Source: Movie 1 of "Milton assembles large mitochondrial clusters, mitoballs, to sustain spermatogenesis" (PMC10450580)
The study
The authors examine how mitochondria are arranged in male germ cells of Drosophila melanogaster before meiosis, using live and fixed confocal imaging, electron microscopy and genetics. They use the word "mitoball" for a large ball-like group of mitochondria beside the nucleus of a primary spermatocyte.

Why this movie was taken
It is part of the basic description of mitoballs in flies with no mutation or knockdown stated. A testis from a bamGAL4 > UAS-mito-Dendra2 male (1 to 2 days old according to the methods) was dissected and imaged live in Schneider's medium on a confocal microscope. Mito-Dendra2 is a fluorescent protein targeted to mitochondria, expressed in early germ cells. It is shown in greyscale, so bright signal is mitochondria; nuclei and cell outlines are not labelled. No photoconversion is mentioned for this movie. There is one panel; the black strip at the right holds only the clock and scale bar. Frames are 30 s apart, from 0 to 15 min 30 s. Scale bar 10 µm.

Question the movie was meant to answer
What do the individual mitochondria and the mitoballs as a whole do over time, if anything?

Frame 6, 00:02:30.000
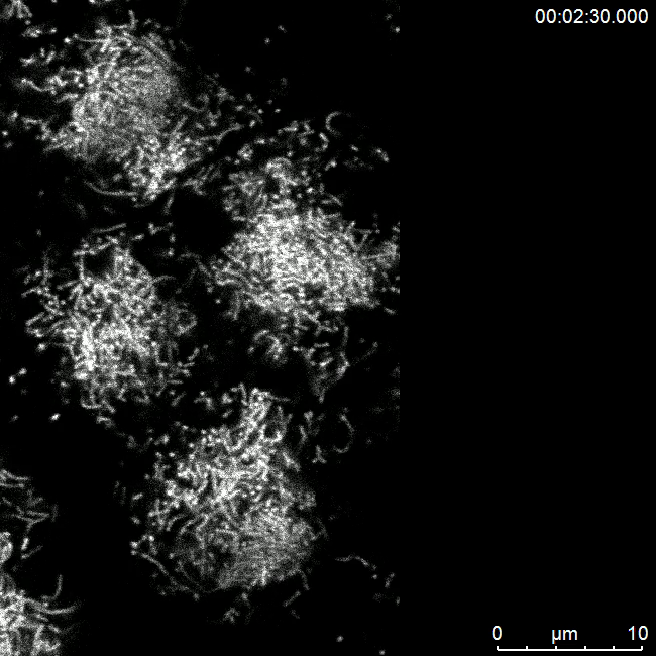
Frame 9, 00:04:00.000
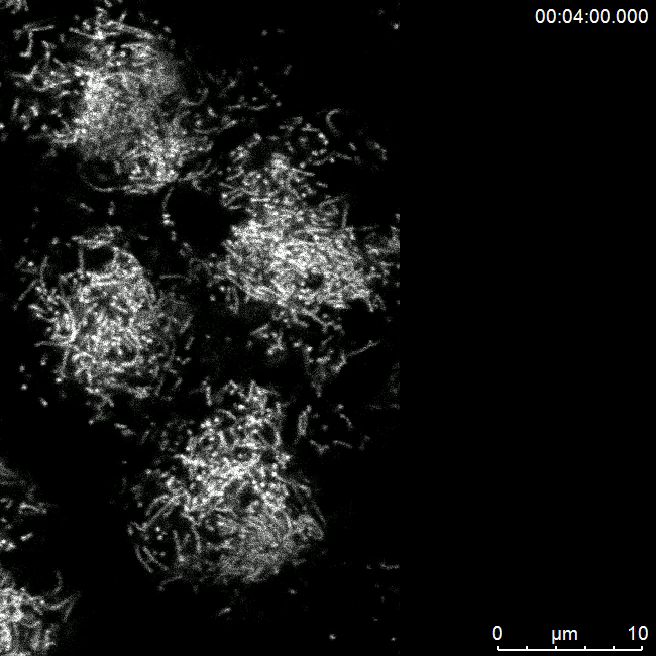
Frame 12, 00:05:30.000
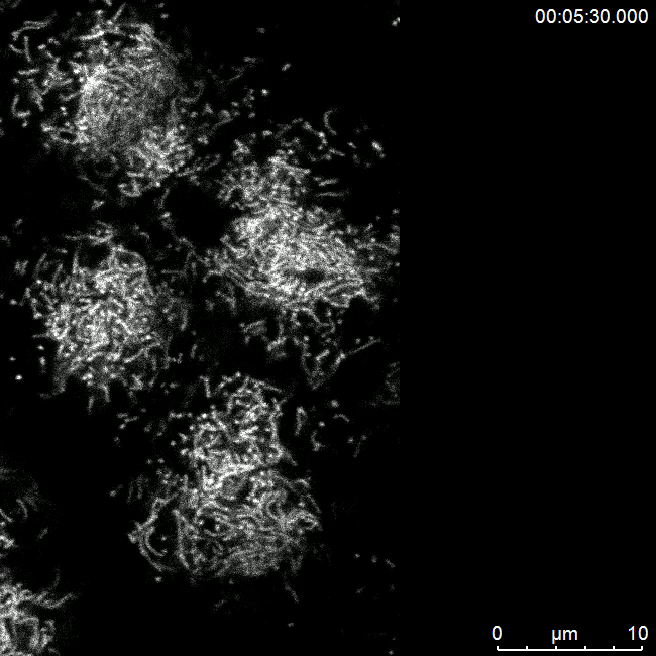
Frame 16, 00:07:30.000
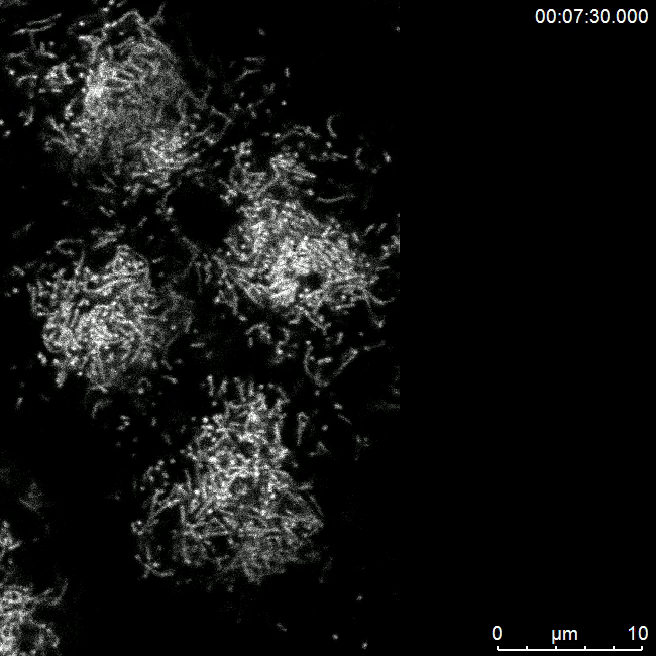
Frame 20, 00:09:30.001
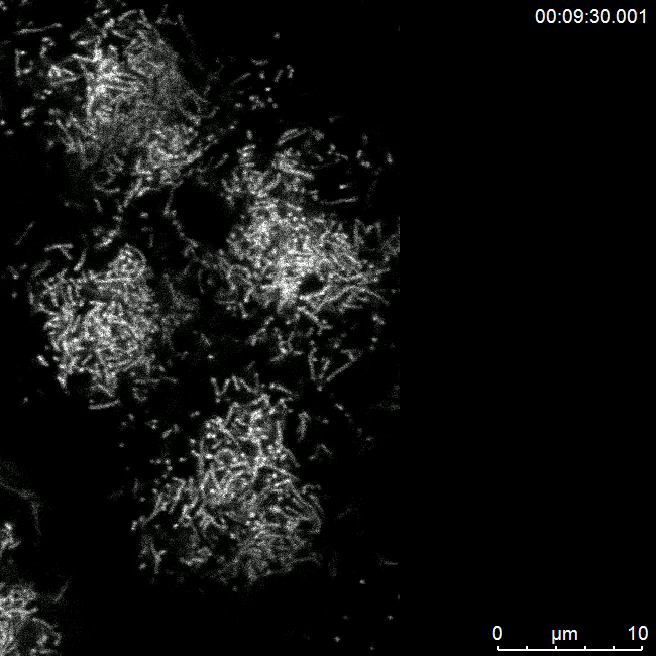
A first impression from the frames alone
A mitochondria-free hole keeps its place inside a mitoball whose members keep rearranging. Seen: a gap about 1 µm wide appears at 2:30, nearly closes at 3:00, reopens at 3:30 and then stays open to 15:30 at about 1.2 by 1.7 µm. It stays within about half a micrometre of one place while the threads around it change. Known: a chance gap in a crowd reshuffling every 30-60 s should fill in. Inference: an unlabelled body (Golgi stack, lysosome, lipid droplet, ER patch or centriole-associated region) is held with the group and could even help organise it. The opening at 2:30-3:30 could be this body arriving or a small change in focal plane. No other mitoball shows so durable a hole in this section, so it may be occasional.

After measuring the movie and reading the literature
Lasting hole in mitoball: probably fusome or Golgi
In one of four mitoballs, a gap about 1.3 µm wide stays open for 12 minutes while the mitochondria around it move; the source paper already describes such cavities and says they mark the fusome, a structure linking sister germ cells, although a Golgi body fits this one almost as well and neither was labelled here.

First, what could not be tested: nothing but mitochondria is labelled and there is one focal plane, so what fills the hole is unknown from this movie.

The hole itself is real. In 1 of 4 mitoballs, a void ringed by mitochondria measures 0.83 µm (largest inscribed disc) at 2:30, 0.39 µm at 3:00 and 0.93 µm at 3:30, then 0.88-1.17 µm in every later frame; its outer size is about 1.1 by 1.8 µm. A gap at almost the same place is already present at 0:30.

It outlasts other gaps. It is the longest-lived interior void in 11 of 12 detector settings, with 25 or 26 detections against 6 or fewer at the main setting. It fails at the strictest setting, and at the loosest one another void reaches 14. It moves with the tissue when the field shifts at 7:00-7:30, which rules out a camera or bleaching spot. The argument from rapid reshuffling needs softening: the pattern right round the hole still correlates at 0.69 after 1 min and 0.45 after 4 min, so neighbours change over minutes, not 30-60 s. And the left mitoball has a 2 µm rim pocket, nearly closed for about 5 min, so durable gaps are not unique to this ball.

The reader listed Golgi, lysosome, droplet, ER and centriole but not the fusome, the branched structure joining sister germ cells. The source paper supplies it: when only mitochondria are seen, the fusome appears within the mitoball as a cavity devoid of mitochondria in certain focal planes. Fig. S3C arrows ten such places, and Movie 2 shows labelled fusome pressed into mitoballs. That dependence on plane also makes the early flicker ordinary, although I found no abrupt focus jump.

The identity remains inference. The hole is smaller than many in S3C, and Golgi bodies of about 1-1.5 µm sit at the mitoball edge in Fig. 3B, a better size match. I put the fusome at about 50% and the Golgi at about 35%. A role in organising the mitoball has no support here; for the fusome the paper argues against it, since mitoballs look normal in mutants that lack it.

The remaining main and supplementary figures follow no hole over time. What is left as new is duration: one cavity, one cell, at least 12 min. Interest is low. A live fusome or Golgi marker with z-stacks would settle it.

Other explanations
1. Golgi body (about 35%). For: EM in Fig. 3B shows Golgi bodies about 1-1.5 µm across by eye, at and just inside the mitoball edge, a better size match; the hole is eccentric, about 2.6-2.8 µm from the nearest edges. Against: the paper places Golgi mainly at the periphery, and this hole is ringed throughout.
2. Other unlabelled body: lysosome, lipid droplet, ER patch or centriole region (about 8%). For: none excluded by the movie. Against: ER intertwines with mitochondria throughout the ball, so an exclusive ER patch has no support; no such body is shown in the figures viewed.
3. Invagination of cytoplasm or long-lived chance gap (about 7%). For: turnover next to the hole is slower than in the whole ball, with correlation still 0.32 at 10 min against 0.17 for an unrelated place (the shared hole edge may add to this); one other void reached 14 detections at the loosest setting. Against: longest-lived void in 11 of 12 settings.
4. Imaging artefact (under 1%). Against: the hole moves with the tissue at 15->16 and it opens and closes early on.

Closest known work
Nearest: PMC10450580 (source, opened). Same holes in the same cell type, assigned to the fusome; S3C is a single image of a different reporter. Left as new: only that one such hole lasts at least 12 min.
PMC12562674 (opened, targeted passages): S2b mitochondrial cluster beside the nucleus in fly spermatocytes; no hole in the passages returned.
PMC9949678 (opened, targeted passages): fusome topology in insect cysts; no mitochondria-free cavity in the passages returned.
PMC3592921 (listing only, not opened): Orbit/CLASP and fusomes in male cysts.

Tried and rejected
Chance gap: made unlikely by comparison with other interior voids over 12 settings, not excluded. Sensor or bleach artefact: rejected, the hole shifts with the field. Abrupt focal jump at 3:00-3:30: looked for as a dip in registered texture correlation, not found. Fast reshuffling (30-60 s) next to the hole: tested and not supported, local correlation is still 0.69 at 1 min. Connected-component area was meaningless in several early frames because the void merged with outside background (about 940 µm²); inscribed-disc and ray measures used instead. Unfiltered ring correlation was kept high by the mitoball envelope and replaced by high-pass correlation. Movie 2 has no scale bar in the frames viewed, so fusome width was not measured.

